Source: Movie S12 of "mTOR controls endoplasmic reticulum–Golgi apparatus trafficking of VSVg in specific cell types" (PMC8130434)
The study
The authors use the RUSH assay to film a model secretory cargo, VSVg, in living cells, and test whether inhibiting mTOR (drug INK128) or losing TSC1, a negative regulator of mTORC1, alters its transport between endoplasmic reticulum (ER) and Golgi apparatus.

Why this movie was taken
It is an example recording for one condition. Caption and file order say primary skin fibroblasts from a tuberous sclerosis patient with a TSC1 mutation (p.E577*). The printed label, "Untreated", instead matches the no-drug control of the INK128 experiment in primary human fibroblasts, so the genotype is unsure. Cells were electroporated with VSVg-EGFP (white), which is held by an ER hook until biotin, added at 0 min, frees it. Spinning-disc microscopy, maximum projections of z-stacks, one frame every 2 min, 0 to 88 min. Single panel; no scale bar visible.

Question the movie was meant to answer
Where is VSVg-EGFP before and after biotin addition in these fibroblasts, and how does its distribution change over time?

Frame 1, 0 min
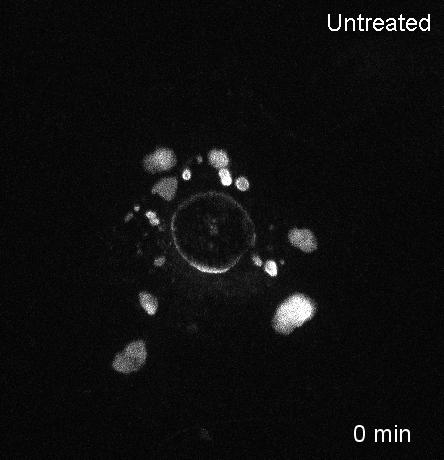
VSVg is a viral membrane glycoprotein that fibroblasts handle like their own secretory cargo: it folds in the ER, leaves through COPII-coated exit sites, passes through the Golgi and goes on to the plasma membrane. In RUSH, an ER-resident streptavidin hook grips the streptavidin-binding peptide on the cargo. Biotin outcompetes that peptide, so a whole cohort of VSVg-EGFP is released together and its transit can be timed. The study asks whether mTOR signalling alters that ER-to-Golgi step; this cell's genotype is uncertain, so I read it simply as one drug-free example.

At biotin addition, the cargo appears to be still held in the ER system. VSVg-EGFP outlines the nuclear envelope, which is continuous with the ER, and is densest along one arc of it. Most of the signal, however, sits in rounded, separate bodies scattered around the nucleus, while the peripheral ER network is barely detectable. These bodies are probably swollen or stacked ER domains packed with hook-bound cargo, as can happen when membrane proteins are overexpressed and cross-linked by tetrameric streptavidin. Aggregates or lysosomal/autophagic deposits remain possible; whether they empty after biotin should help distinguish these. No compact juxtanuclear ribbon is evident, so there is no clear sign of Golgi filling yet.

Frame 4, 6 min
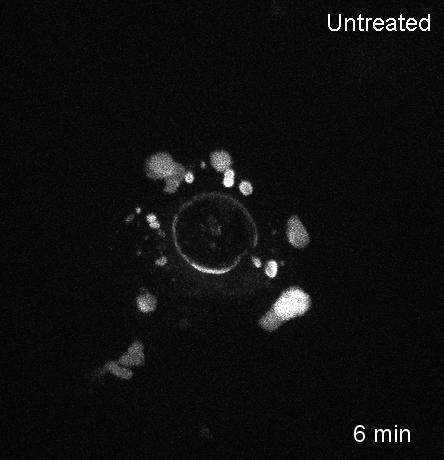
VSVg-EGFP has not visibly moved on to the Golgi, but its largest deposits are changing shape. The nuclear envelope stays labelled and no juxtanuclear ribbon has filled. A lag is expected: biotin must enter and displace the hook, then cargo must gather at ER exit sites, and in many RUSH experiments Golgi filling takes about 10 to 20 min.

The large bodies behave as soft compartments rather than rigid aggregates. The outlying one holds its shape until 2 min, sends out a protrusion by 4 min and looks divided by 6 min, while two bodies beside the nucleus come into contact. The brightest body extends a dimmer lobe; the persistent step in intensity suggests a thinner region or a second body sliding out from beneath it, since projection hides depth. The small, dense bodies barely change. Biotin may be loosening cross-linked ER membranes, or motors may be pulling on them; without pre-biotin frames, the cause is open.

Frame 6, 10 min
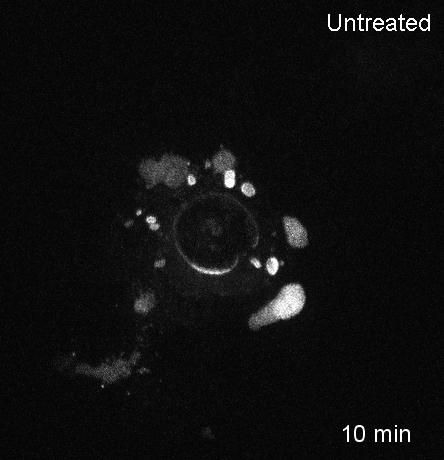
The large VSVg-EGFP deposits are now opening up, which fits hook-bound ER domains being released by biotin. The main part of the outlying body is a single elongated mass at 8 min, so its apparent division at 6 min was not lasting fission. A separate dim patch now lies beyond it, where the body reached out at 4 to 6 min; by 10 min the two are joined into one dim, ragged band with small puncta around it, so cargo is probably spreading into thin membrane at the cell's edge. The two touching bodies beside the nucleus merge into one broader, dimmer mass, and a third body frays at its edge. Losing cross-links would let stacked membranes unfold and cargo spread back into connected ER. Because small dense bodies stay bright, bleaching alone cannot explain the dimming; those bodies may be packed more tightly or be a different compartment.

The nuclear envelope also fades away from its dense arc, by roughly a quarter to two fifths between 8 and 10 min, perhaps as cargo drains through continuous ER. The new puncta could be ER exit sites or early carriers, but without a COPII marker they could equally be ER fragments. No Golgi ribbon has filled, so release appears to precede detectable Golgi arrival.

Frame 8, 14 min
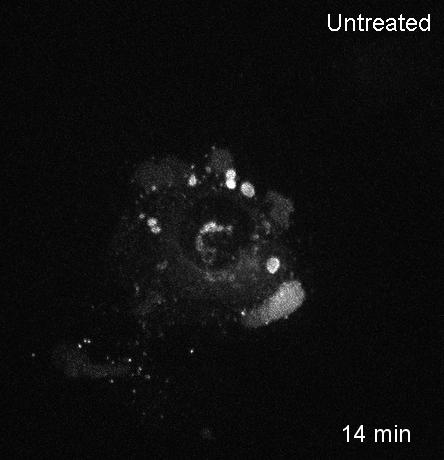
The cargo wave has reached what is very probably the Golgi. A curved, beaded VSVg-EGFP ribbon is first detectable at 12 min and clear by 14 min; it falls inside the nuclear outline because the projection collapses a Golgi lying above or below the nucleus. A faint patch in the same place has been there, unchanged, since biotin addition, so it is not early filling. It could be a little cargo that escaped the hook beforehand, or ER lying over or folded into the nucleus.

The ER side empties in parallel. The nuclear envelope loses its sharp rim, and its dense arc drops by more than half between 10 and 12 min, just as the ribbon appears. The large deposits fade to thin patches, and even the brightest one loses about a third of its signal by 14 min. A diffuse perinuclear haze rises, consistent with freed cargo spreading through connected ER. Puncta multiply around the emptying deposits and at the brightest one's edge, as expected if COPII exit sites and ER-to-Golgi carriers are loading there, though no marker confirms this.

Most small dense bodies persist, but one beside the nucleus is no longer visible, so at least some may be releasable.

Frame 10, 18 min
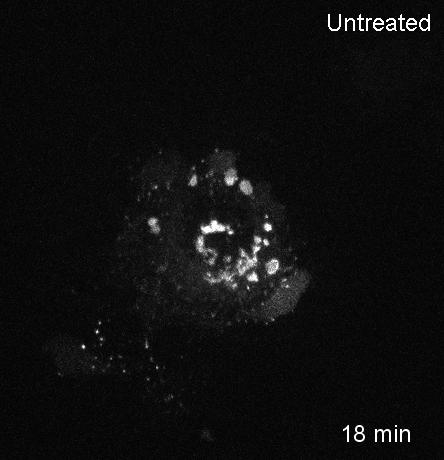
The Golgi is now filling faster than it exports VSVg-EGFP, and cargo is concentrating there. The first ribbon brightens at 16 min and strongly by 18 min, while beaded elements on the opposite side of the nucleus brighten and partly join into a second arc. Those elements grow out of what I called ER haze at 14 min, so part of that haze was probably already pre-Golgi or Golgi membrane.

The donor side keeps draining: the largest deposit loses much of its signal, and puncta gather along its nucleus-facing edge, where exit sites or carriers could be collecting cargo. The outlying patch also fades, leaving a weak, broad glow, scattered puncta and one short streak, perhaps a tubular carrier. Two-minute sampling cannot show their direction of travel.

The small dense bodies behave differently from one another. Two touching ones broaden into a single body and lose more than a third of their signal, so they are probably slow-releasing cargo stores rather than inert aggregates. Several others dim by about a tenth to a quarter from 12 to 18 min, while the body next to the touching pair hardly changes. That unevenness means bleaching is at most a minor part of the dimming, and it cannot explain the Golgi's gain.

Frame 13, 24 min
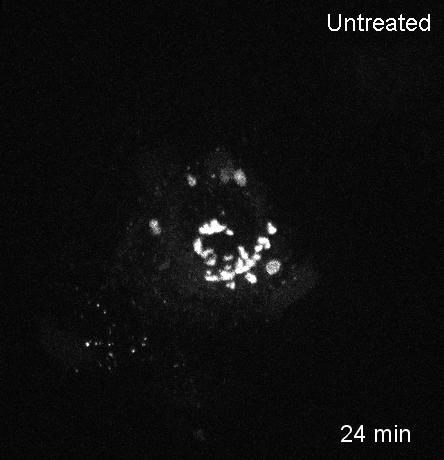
The Golgi is still taking in VSVg-EGFP faster than it exports it, while the donor ER is nearly drained. The later, haze-embedded arc catches up with the first ribbon: its faint beads sharpen into thick, bright elements, and the two arcs now form a broken horseshoe. This fits arriving carriers fusing with Golgi stacks and concentrating cargo there, although near-clipped brightness hides the filling rate.

The largest deposit is now barely above background, and puncta around the main cell body have thinned out, as expected when less cargo remains to load. In the outlying area, several puncta persist, and the brightest stays almost in place for 6 min. Such puncta are more likely ER exit sites or nearby pre-Golgi intermediates than carriers in transit.

Stored cargo leaves unevenly: one of the paired dense bodies fades strongly while its neighbour and the rounded body beside the Golgi persist. That contrast argues against bleaching as the sole cause. No plasma-membrane labelling is evident yet.

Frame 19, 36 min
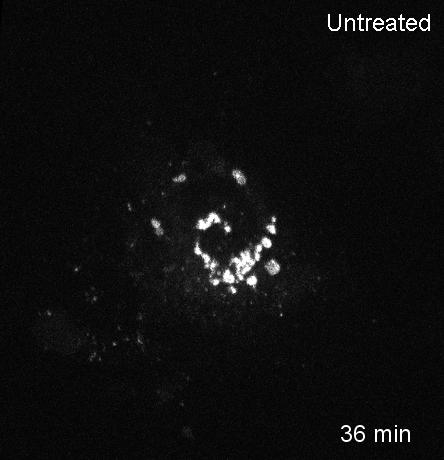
VSVg-EGFP appears to be starting to leave the Golgi, so the balance is shifting from filling to export. The Golgi horseshoe changes little until about 30 min, then its lower arm thins into separate beads with darker gaps by 34 to 36 min, as expected if cargo is lost faster than the drained ER replaces it. Clipped brightness hides when the decline began, and bleaching or stack rearrangement could contribute.

Over the same minutes, faint puncta appear widely around the nucleus and far into the periphery, including areas that had almost none at 24 min. Their number dips to a minimum at about 30 min and then more than doubles, which separates an earlier population from a new one. With little donor ER signal left, the new ones are more likely post-Golgi carriers than ER exit sites, though direction is unresolved. The bright, stationary outlying puncta give way to dimmer, shifting dots and short streaks, so exit sites may be emptying there while carriers pass through. The dim patch left by the outlying deposit is weakest at 30 min and slightly stronger by 36 min, so that membrane is still there and may be receiving cargo. No plasma-membrane outline is visible yet.

The rounded body beside the Golgi barely fades, which weakens my slow-release reading for that body; it may be a separate compartment.

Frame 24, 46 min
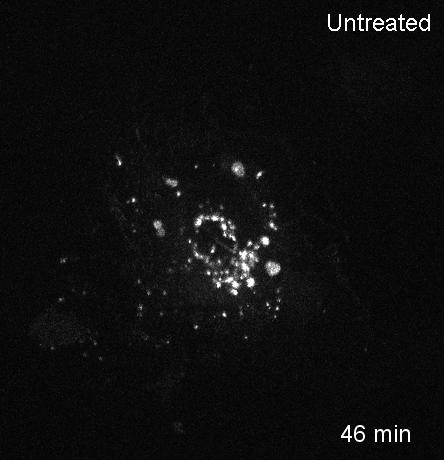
The Golgi is now in clear net export, sending VSVg-EGFP out in carriers faster than it is resupplied. Its two arms empty out of step: the lower arm keeps breaking into beads, while the upper ribbon stays thick until about 40 min and then splits into smaller, dimmer beads; by 46 min the arm along the nuclear edge is a row of separate dots. Bleaching is an unlikely main cause, because the rounded body beside the Golgi stays bright while puncta outside grow brighter and more numerous.

Those puncta change position between frames and at 44 min line up in short rows, one running outward from the Golgi, which suggests carriers moving along microtubules. A thin strand within the Golgi ring at 46 min may be an export tubule. Beads also appear across the ring's open side from 42 min, so the Golgi is probably remodelling as well as emptying.

Very faint lines at the cell's margins, just detectable from about 40 to 44 min, could be the first plasma-membrane delivery, but they barely exceed background. The remaining dense bodies hardly fade, which further weakens my slow-release reading.

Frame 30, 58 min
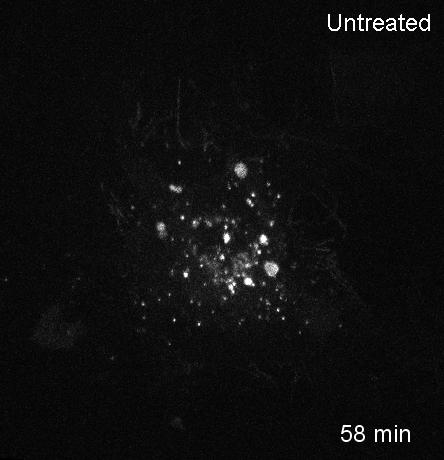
VSVg-EGFP is now emptying from the Golgi, and the first of it is probably reaching the plasma membrane. The Golgi ring is still recognisable at 48 to 50 min, then loses its beads and is mostly broken up by 54 min; by 58 min only faint remnants and a dim haze remain. The steady dense bodies again argue against bleaching as the main cause.

Scattered puncta remain numerous around the nucleus, so carriers are probably still in transit, while the outlying region has fewer, as if that route is running out of cargo. Thin peripheral lines strengthen from about 48 to 50 min on several sides of the cell and stay roughly in place, and by 56 to 58 min a fan of short strands shows at one lateral margin. This fits cargo inserted into cell edges, folds or fine protrusions and supports the tentative delivery seen earlier. Carrier tubules would be expected to shift more.

A few compact elements near the Golgi stay bright. One stands out as the ring disperses, and it can be followed back to the end of the upper ribbon at 46 to 50 min, so it is probably a late-emptying Golgi or TGN domain rather than something newly arrived. The others could also be endosomes holding internalised cargo.

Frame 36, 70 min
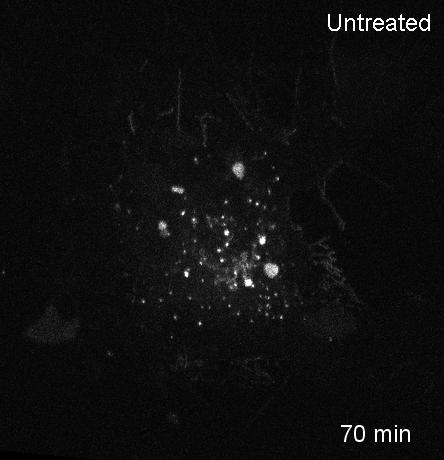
VSVg-EGFP is now mostly past the Golgi, and its build-up at the cell surface is the clearer trend. The Golgi's last beads along the nucleus fade into weak haze, and one bright cluster disperses by about 64 min, so a small residue is draining slowly. Meanwhile, thin peripheral lines sharpen, the fan of strands at one lateral margin grows denser and more branched, and a second set of fine lines strengthens along the lower margin. Their shape suggests membrane-rich folds, filopodia or retraction fibres displaying delivered cargo.

A dark gap between the cell body and a lateral line becomes sharply outlined by 64 to 70 min. The gap itself is as dark now as at 40 min, so nothing shows it opening in this interval; its borders probably become visible as they gain cargo. The faint glow of the cell body beside it suggests that VSVg also coats the flat membrane there, although cytoplasmic signal could contribute.

Puncta below the nucleus move less than before: from 64 to 70 min about half keep their positions, against only about a fifth from 44 to 50 min. Fewer of them are therefore carriers in transit, and the stationary ones may be endosomes, paused carriers or residual exit sites. The compact elements near the Golgi persist, one shrinking, while the large dense bodies scarcely change and look increasingly like a separate compartment.

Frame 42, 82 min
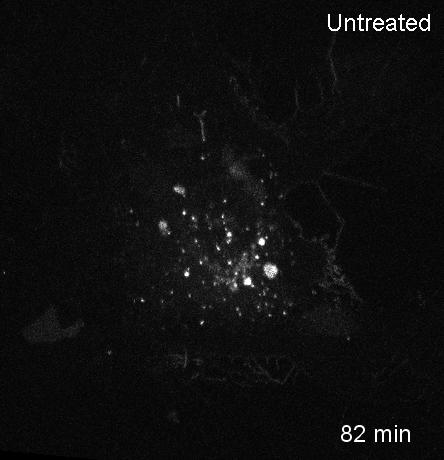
One VSVg-EGFP store beyond the upper side of the perinuclear area finally opens, long after the main wave has passed. This large dense body keeps its compact shape to 74 min, gains a dim halo at 76, and by 82 min has become a faint streak that spreads both ways but further toward the nuclear region. Its neighbours stay bright, so bleaching is not the cause. The local, elongated spread fits cargo moving into connected membrane, probably ER, as a stacked domain unfolds, much like the outlying deposit at about 10 min. Rupture of a separate organelle is possible. This weakens my "separate compartment" reading for this body, though the others remain unexplained. The Golgi remnant shows no second filling so far.

Meanwhile, surface VSVg-EGFP follows a changing cell edge. One long, straight upper fibre shortens steadily until only a short stub is left, as a retracting fibre would. The link between the lateral line and the branched margin comes and goes: it is present at 72 min, missing at 74, partial at 76, missing at 78 and present again at 80 to 82 min. A thin, mobile fibre that bends or leaves the imaged depth would do this, so its disappearance need not mean breakage. The compact elements near the Golgi persist, which favours late or stalled cargo or endosomes over ongoing export.

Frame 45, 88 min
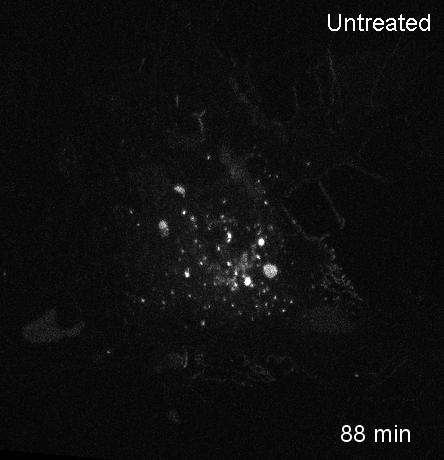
VSVg-EGFP has settled into its late distribution, and the remaining change is mainly at the cell surface. The lateral line still reaches down toward the branched margin at 84 min, but from 86 min its lower part is not visible and the line ends in a small knob. The same link has vanished and returned before, and the knob was already there during earlier gaps, so this is more probably another flicker of a mobile fibre than proof that a retraction fibre has detached and recoiled. Meanwhile, the line on the cell-body side of the gap becomes sharper and more continuous, probably marking the cell's edge there, and the fine lines along the lower margin stay well labelled.

Inside, the late-opened store dims a little further and remains a faint streak, and the Golgi remnant stays a weak haze, so its cargo has produced no detectable second wave; it may be too little, or need longer. The compact elements and remaining dense bodies persist, their identity unresolved without markers. In this cell, most visible cargo has passed from ER through Golgi, with probable surface delivery, while a minority stays inside.

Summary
VSVg-EGFP is a membrane cargo held in the ER by a streptavidin hook; biotin frees it as one cohort. At 0 min it marks the nuclear envelope and rounded, probably ER-derived deposits. By 6–10 min the large deposits deform, merge and dim, consistent with cross-linked membranes loosening. The probable Golgi is first detectable at 12 min and clear by 14 min, as the nuclear rim fades and puncta, possibly exit sites or carriers, multiply. Cargo concentrates into a broken horseshoe by 24 min, which holds until about 30 min. The balance then shifts to export: the lower arm separates into beads by 34–36 min and the upper one after about 40 min, puncta spread outward, and most of the Golgi signal is gone by 58 min. Faint marginal lines, just detectable from about 40–44 min, strengthen from 48–50 min and trace folds, edges and fibres by 88 min, which suggests surface delivery. Several dense bodies and compact juxtanuclear elements keep their cargo, although one dense body opens at 76–82 min.

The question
Partly answered. At biotin addition (0 min), VSVg-EGFP lies in the nuclear envelope and in deposits that are probably ER; there are no pre-biotin frames. It then moves to a juxtanuclear, Golgi-like structure (first seen at 12 min, prominent from 18 to about 40 min), into scattered puncta (a second population rising from about 32 min), and probably to the plasma membrane (from about 48 min, clearest at 64–88 min). The sequence is clear, but compartments are inferred from shape and timing because no Golgi, COPII or surface marker is present. Clipped brightness hides exact filling and emptying rates. Captions and printed labels disagree elsewhere in this set too (the recording captioned as control MCF7 cells is labelled "TSC patient"), so genotype, and strictly even cell type, rest on an uncertain caption. One cell cannot show any effect of mTOR or TSC1.

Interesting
1. Cargo stores release unevenly: most large deposits open between about 8 and 22 min, one dense body waits until 76–82 min, and others persist. A dense nuclear arc plus rounded bodies resembles organised smooth ER (nuclear karmellae and whorls), which forms when ER membrane proteins oligomerise excessively (PMC7804115). The recording labelled "TSC patient" starts with similar bodies, but nearly all of them empty by about 38 min. Differences in packing could explain the holdouts, or some may be lysosomes or aggregates. The difference is clear, its cause uncertain. ER and LAMP1 markers, correlative electron microscopy and photobleaching for continuity would test this.

2. The outlying deposit leaves a dim patch that never disappears: it forms at 8–10 min, is weakest at about 30 min, then drifts outward, compacts and brightens to 88 min. A haze at the former largest deposit also widens several-fold between about 34 and 66 min. Both gains follow the start of Golgi export, so they may be thin, spread membrane receiving surface cargo; altered ER taking up newly made VSVg is the alternative. Confidence is low, because movement or focus could contribute. ER and surface markers and cycloheximide would help.

3. Compact elements near the Golgi stay bright after most Golgi signal disperses. One can be traced back to the end of the upper ribbon at 46–50 min, which favours a late-emptying Golgi or TGN domain for it; others may be endosomes with internalised VSVg. Retention is clear, identity is not. TGN46 and EEA1 markers, surface antibody uptake and endocytosis inhibition could separate these.

